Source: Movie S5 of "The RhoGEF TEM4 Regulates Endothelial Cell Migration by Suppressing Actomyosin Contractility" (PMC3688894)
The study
The authors use shRNA knockdown and live imaging in human umbilical vein endothelial cells (HUVECs) to ask what TEM4, a RhoGEF (a protein that loads Rho family GTPases with GTP), does in cell migration.

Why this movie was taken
It is the knockdown half of a pair; a separate movie shows cells with non-specific control shRNA. The HUVEC shown expresses TEM4 shRNA #3. Left panel (RhoC-BiFC): a split-Venus sensor, one half fused to wild-type RhoC and the other to the Rho-binding domain of ROCKI; fluorescence forms when GTP-loaded RhoC binds that domain. Right panel (Lifeact-tRFP): F-actin in the same cell, also used to keep the focal plane towards the bottom of the cell. Both panels are greyscale. Spinning disk confocal, 63x objective, 1 frame per min, about 41 min in total; no clock is printed. Scale bar 10 µm.

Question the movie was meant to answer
In a cell with reduced TEM4, where is the RhoC sensor signal over time, and how does it relate to the cell's edges and their movement?

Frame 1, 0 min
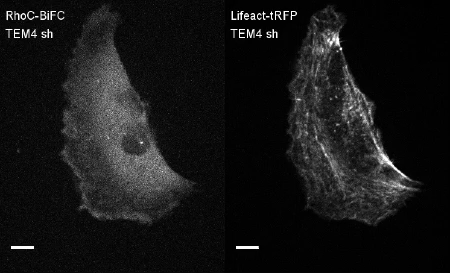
This endothelial cell moves by coupling actin-driven protrusion at some edges to RhoA/B/C-driven contraction elsewhere. GEFs load Rho with GTP, and active Rho recruits ROCK, which promotes myosin II contraction and supports stress fibres. With TEM4 reduced, the experiment asks where RhoC still engages its effector domain, and whether those sites follow retracting or protruding edges. Because split Venus matures slowly and, once joined, is largely irreversible, the sensor shows where accumulated RhoC–ROCKI-domain complexes reside better than it shows RhoC switching off.

The cell is spread and polarised in shape. Its long concave side carries a strong actin cable running into a pointed corner, as expected of an edge under tension, while the opposite, convex side and the broad end are scalloped, with finer actin, and are probably lamellar. Stress fibres run along the cell's length, and actin is dense at the narrow neck.

RhoC-BiFC is mostly diffuse through the central cytoplasm, where the cell is probably thicker, and is low in a round compartment, probably the nucleus. A thin rim also lines parts of the convex side and broad end, whereas the actin-rich concave edge has no comparably distinct rim. One frame cannot show which edges are advancing.

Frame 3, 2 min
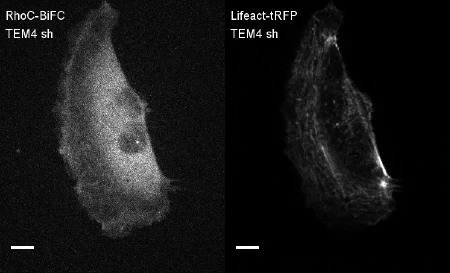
The cell gives up one corner while extending its broad end and, more slightly, its convex side. The pointed corner pulls in by roughly 10 µm in two minutes and leaves thin retraction fibres still attached to the substrate. Its actin cable shortens and straightens, and F-actin gathers into a compact knot where the corner stops, as expected if myosin II-driven tension outpulled the adhesions there; neither myosin nor adhesions are labelled.

RhoC-BiFC shows no matching focus at that knot. It stays diffuse and looks brighter in the central cytoplasm, which could reflect a thicker, recoiling cell body as much as new complexes. The convex-side rim persists, with faint new lamella beyond it in places, while the rim at the broad end breaks into a patchy band as that end advances about 5 µm. The slow sensor could lag behind new membrane.

Lifeact dims overall, so weaker stress fibres need not mean disassembly. A second signal-poor region is now clear, making the nuclear assignment less certain.

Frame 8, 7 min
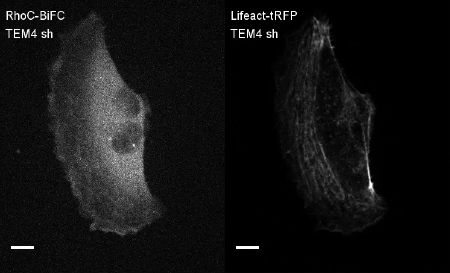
The cell now moves mainly sideways, across its long axis: its convex side advances by 3–5 µm as the lower, cabled part of the opposite concave edge is drawn in by 4–6 µm, while the margin beside the signal-poor compartments stays put. This makes the convex side the main front and the actin-cabled edge the rear; the broad end stops advancing. The old corner's retraction fibres disappear early, and the F-actin knot stays at the end of its cable as both move inward, consistent with sustained tension there. At the far end, the thin flared tip of the neck also withdraws, by about 5 µm from 4 to 7 min, until F-actin-dense spikes mark its end. Behind the front, long parallel stress fibres become clearer, perhaps bracing the new lamella.

The RhoC-BiFC rim travels with the convex edge. Small protrusions bulge from it, and fainter lamella near the neck has a rim by 6–7 min. Complexes may be carried with the membrane or form there, though ruffled, folded membrane would also brighten it. Most of the cabled rear still lacks a distinct rim; the bright strip beside the two signal-poor compartments, possibly nuclei, could be squeezed cytoplasm.

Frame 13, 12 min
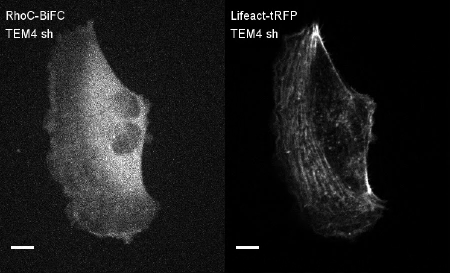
The cell now spreads its front more than it hauls in its rear, while the narrow neck slips back a little further. The lower convex side pushes out by roughly 5 µm, mostly after 10 min, and the adjoining broad end extends by 3–4 µm with it. The lower cabled rear barely shifts. The neck tip draws in by another 2–3 µm, leaving short spikes that are probably retraction fibres, as F-actin condensed there feeds a sharper cable along the upper concave edge. That repeats the first corner's behaviour and suggests tension concentrating at a shrinking anchor. Parallel stress fibres lie closer to parts of the upper front, but behind the fast lower lamella the fibre-poor zone widens by about 2 µm, so there the bundled actin lags the new membrane.

RhoC-BiFC still rims the upper convex edge, but where the lamella advances fastest the rim breaks into a broad, diffuse zone, so complexes do not simply concentrate with speed. The condensing neck has no comparable RhoC focus. Small signal-bearing protrusions beside the two signal-poor compartments show that the rear margin is not wholly quiet. Both labels brighten, so a focus or exposure change could explain this rather than more active RhoC.

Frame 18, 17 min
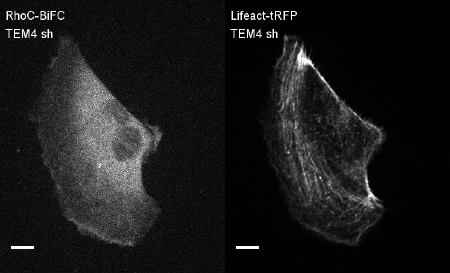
The cell releases its neck and straightens its upper rear edge while opening a small protrusion in the middle of that same rear. The F-actin knot slides inward by about 13 µm, at 2–4 µm per minute and fastest between 15 and 16 min. It leaves fine spikes, and the cable behind it brightens and straightens, as expected if myosin-driven tension again broke the end adhesions. The upper front meanwhile advances about 5 µm beyond the main stress-fibre bundle.

RhoC-BiFC still shows no focus at the slipping knot. It rims the lower front sharply at 14 min as that margin fills out and smooths, then becomes patchier, so the earlier broad zone was a passing state. The rear protrusion is faint at 14–15 min, then ruffles with brighter RhoC-BiFC at 16–17 min. This ties peripheral signal more to protrusive or ruffling membrane than to retraction, though folding alone could brighten it. The upper signal-poor compartment fades, probably because it deforms or leaves focus.

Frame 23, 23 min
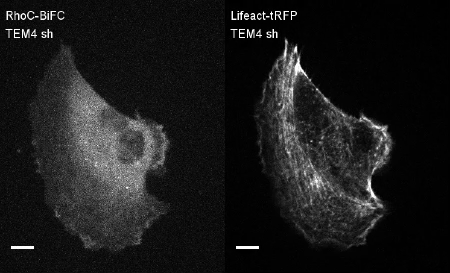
The cell turns the middle of its rear into a second protrusive site, so its front-to-rear polarity is weakening. The small rear ruffle first juts out as an irregular lobe at 19–20 min, then broadens along the margin to roughly twice its earlier width by 23 min. The old front has not yet given way: its lower convex side still gains about 4–5 µm, so the cell spreads on two opposite sides at once. The upper rear cable meanwhile dims and bows inward, becoming thin and beaded. This is probably actin remodelling and lower line tension, although its end knot persists and slips inward by about 4 µm as the upper tip narrows to spikes.

RhoC-BiFC fills the new lobe at 19–20 min, then forms a curved band along its outer edge with a dimmer strip behind. F-actin forms matching arcs by 23 min, so ruffling or folded membrane could account for part of both signals. The broad end pushes out unevenly, its rim breaking into patches at scalloped points. The retracting tip again shows no RhoC focus, strengthening the association with protrusive, ruffling margins; without the control, this cannot be assigned to TEM4 loss.

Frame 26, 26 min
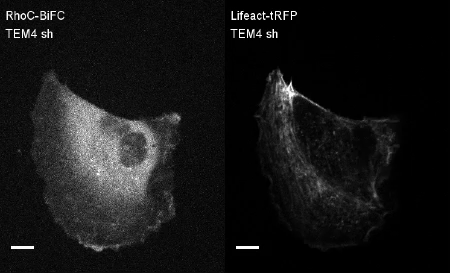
The cell is now shifting its protrusive activity to its former rear, as the convex front nearly stalls and the upper tip collapses inward. The rear lobe pushes out a further 5 µm or so, and by 26 min thin lamella fills much of the notch between it and the broad end's corner. The actin cable that bordered the notch dims and is left inside the cell, probably as new lamella grows past it.

The tip shortens by about 12 µm, slowing by 26 min, and its F-actin knot follows and condenses. The cable beside the knot sharpens and straightens again, so the slackening inferred at 23 min was temporary or local.

RhoC-BiFC marks the lobe's outer edge, then its drawn-out corner, plus patches on the advancing broad-end corner and a rim below; the knot still lacks a matching focus. The central signal brightens while Lifeact falls to less than half. Lifeact has already dimmed this far and recovered once in this cell, so a shift in focal plane explains it better than bleaching or actin loss; cytoplasm piling up as the tip retracts may add to the central signal.

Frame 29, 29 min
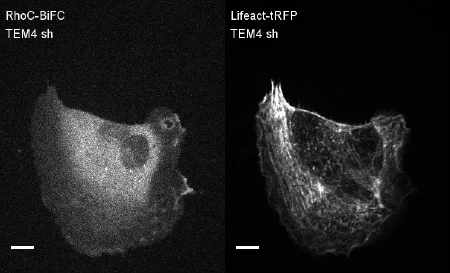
The cell keeps hauling in its upper tip while spreading from the former rear, so the polarity switch continues. The tip loses about another 5 µm, ending as parallel actin-rich spikes. The knot slides inward and merges into the stress-fibre bundle behind them, while the cable beside it bows inward and sprouts short spikes, probably retraction fibres. There is still no RhoC-BiFC focus there.

The rear lobe rounds out. A small RhoC-BiFC ring appears at its corner at 27 min, then widens to roughly 4–5 µm as thin lamella extends beyond it. This is probably a circular ruffle or macropinocytic cup. Doubled membrane would raise the signal, but RhoC itself may be active there: in fibroblasts a RhoC FRET sensor reports high activity in the actin ring before a cup closes [PMC3818223]. The lamella nearer the broad end advances by about 7 µm, drawing out a RhoC-BiFC-rich point, while the rim beneath the broad end fades.

Lifeact brightens again as central RhoC-BiFC dims slightly, as expected if focus returns toward the cell base, so the newly clear internal fibres need not be new.

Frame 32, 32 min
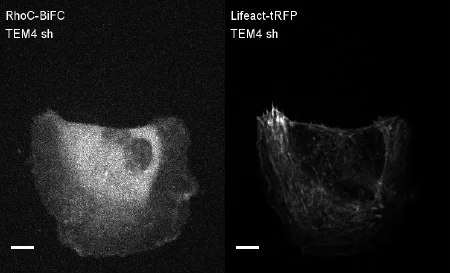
The cell finishes collapsing its upper tip into a blunt, actin-rich corner while filling in its former rear, so its shape now fits the new direction of spreading. The tip loses another 10 µm or so, leaving short spikes where stress fibres end in thick, dense actin. The upper rear edge draws in beside it, and its cable thins and straightens. Adhesions have probably let go stepwise under tension. RhoC-BiFC still forms no focus at the corner.

The notch lamella pushes out about 5 µm, rounding the margin between the lobe and the broad-end corner, as the lobe's upper edge slips back. The RhoC-BiFC ring meets that receding edge at 30–31 min and is gone by 32 min; such brief life suits a ruffle or cup, though uptake is not shown. The pointed corner becomes a rounded bulge keeping a RhoC-BiFC patch, and a rim reappears on the broad end's advancing side.

Central RhoC-BiFC rises again as Lifeact dims, so a focus shift may explain the fading internal fibres.

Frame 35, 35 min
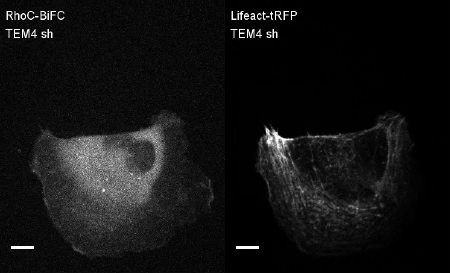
The cell stretches between two anchors as its remaining upper edge tightens and one flank spreads. The collapsed corner draws in by another 8 µm or so, keeping its spikes and dense F-actin. The cable running from it straightens from a sagging arc and stands out more sharply without shortening, probably under myosin-driven tension, and carries no distinct RhoC-BiFC rim. The opposite corner pushes out slightly in a ruffle.

The bulge on the former rear advances about 7 µm, mostly from 33 to 34 min, as the margin beside it fills in. RhoC-BiFC is faint at that edge during the jump, then forms a crisp curved rim at 35 min, once the edge has slowed. The stalled convex front also gains a sharper rim, while the rim on the broad end near the bulge fades. I should therefore qualify the earlier link: signal marks ruffling or pausing lamellar edges, not protrusion as such, and slow Venus maturation could add delay.

A small RhoC-BiFC spot persists in the central cytoplasm, possibly a vesicle or a sensor aggregate.

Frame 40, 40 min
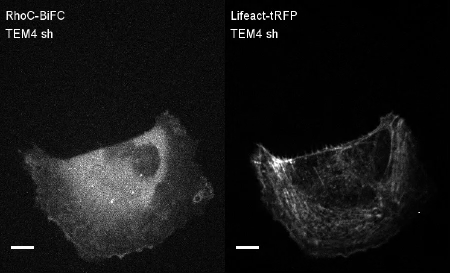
The cell now contracts and spreads at the same corner. The F-actin knot slides inward by roughly 10 µm, fairly steadily until 39 min and then little further. The cable it anchors tilts inward, leaving short spikes that are probably retraction fibres. Thin lamella outside the knot stays spread and pushes out a few micrometres, drawing into a new point by 40 min. Tension in the cable therefore need not pull in the neighbouring membrane.

RhoC-BiFC still shows no focus at the knot or along the cable, but it marks the ruffled edge beside them, most clearly at 39 min, and scalloped points along the lower margin. The bulge on the former rear has stalled; a small RhoC-BiFC ring appears there at 36 min and persists, with a faint F-actin ring at 37 min, supporting a circular ruffle or cup where folded membrane adds signal.

Renewed ruffling on the convex side means the polarity switch I described was incomplete. More spots dot the central cytoplasm, possibly vesicles or sensor aggregates.

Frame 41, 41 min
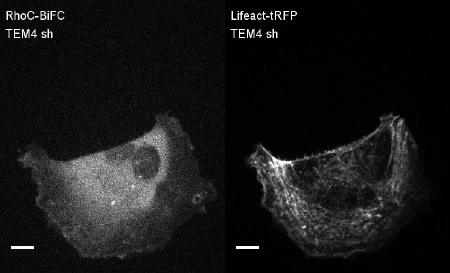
The cell holds its overall shape in this last minute, with the cable tethered between two ruffling corners. The F-actin knot barely moves, so the fast inward slide has paused, and the cable still bears short spikes along its concave edge. Outside the knot, the lamella widens slightly into a ruffle. RhoC-BiFC marks its outer edge, and both labels outline a small ruffle farther along the convex side. The RhoC-BiFC ring on the former rear persists, now at least five minutes old, which is long for a simple cup, so a stable fold or vesicle is also possible. Lifeact brightens generally, so sharper internal fibres probably reflect focus rather than new assembly.

Across the movie, RhoC–ROCKI-domain complexes stay in the central cytoplasm and at ruffling or pausing lamellar edges, with no matching focus at the retracting actin knots or cables. That does not exclude brief RhoC activity there, given the slow sensor, and assigning the pattern to TEM4 loss needs the control cell.

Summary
This endothelial cell moves by balancing lamellar protrusion against tension in stress fibres and edge cables, which is probably generated by myosin II downstream of Rho and ROCK. It first pulls in a cable-linked corner (0–2 min), then shifts sideways, with its convex side as front and its concave side as rear (2–17 min). From about 14–17 min a ruffle opens in the middle of the rear. By 26–32 min it has become a broad lamella, while the convex front stalls. The long upper end shortens by about 45 µm between 0 and 32 min, as dense F-actin knots slide inward and leave spikes, probably retraction fibres; the broad end advances only about 15 µm, most of it by 27 min. The cell's centre therefore ends about 25 µm nearer the broad end, carried more by retraction than by one persistent front. By 41 min a concave, actin-cabled edge spans two corners that carry ruffles, and the convex side is ruffling again. RhoC-BiFC remains mostly in the central cytoplasm, with thin, changing patches at some lamellar edges.

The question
RhoC-BiFC is strongest and diffuse in the central, probably thicker, cytoplasm and weak in the lamella. A thin, broken rim marks ruffling, pausing and some advancing edges (0, 12, 26 and 32 min), but it fades or spreads during some fast advances (12 min, 33–34 min). No matching focus appears at retracting knots or along the taut cable (26, 32 and 41 min). The paper's control film differs at the front: there a continuous leading-edge band grows from 2–3 µm to as much as 8–10 µm wide and becomes as bright as the cell centre, whereas here the rim is usually about half as bright as the centre or less, over a lamella at about a fifth. The control's main actin knot also lacks a RhoC focus, so that absence is not peculiar to the knockdown. With one cell of each kind, weaker RhoC signal at the front is what TEM4 loss would predict but not proof. Thickness, folded membrane and slow, largely irreversible Venus assembly all shape the signal.

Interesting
Actin knots slide inward and cables straighten without local RhoC-BiFC (26–41 min). Contractility may depend on RhoA or on RhoC activity too brief for this sensor. I am confident of the missing focus, less so of the cause. A reversible RhoA or RhoC FRET sensor with labelled myosin light chain, plus ROCK inhibition, would test this.

The former rear becomes a protrusive site (17–32 min) and the old front later ruffles again. Reduced TEM4, a GEF that binds stress-fibre actin and activates RhoC [PMC3404065], might destabilise polarity, perhaps through weak front RhoC or excess contractility; a companion film's caption reports that the ROCK inhibitor Y-27632 restores persistence in TEM4-depleted cells. In the bright-field knockdown film two of three well-framed cells end near where they began while swapping protrusive ends, but control cells also turn. The switch is clear, but its link to TEM4 in this cell is a guess. Tracking many control, knockdown and shRNA-resistant rescue cells, with labelled paxillin and low-dose blebbistatin, would test it.

Two rounded, signal-poor compartments lie side by side at 12 min, and the upper one stays as a fainter patch against the rear edge to the end. Each covers about 100 µm², roughly half the control cell's nucleus. The cell could be binucleate, perhaps after failed cytokinesis, or have a lobed nucleus or large vacuole. My confidence is low. A DNA dye, z-stacks and counts in control and knockdown cultures would decide.

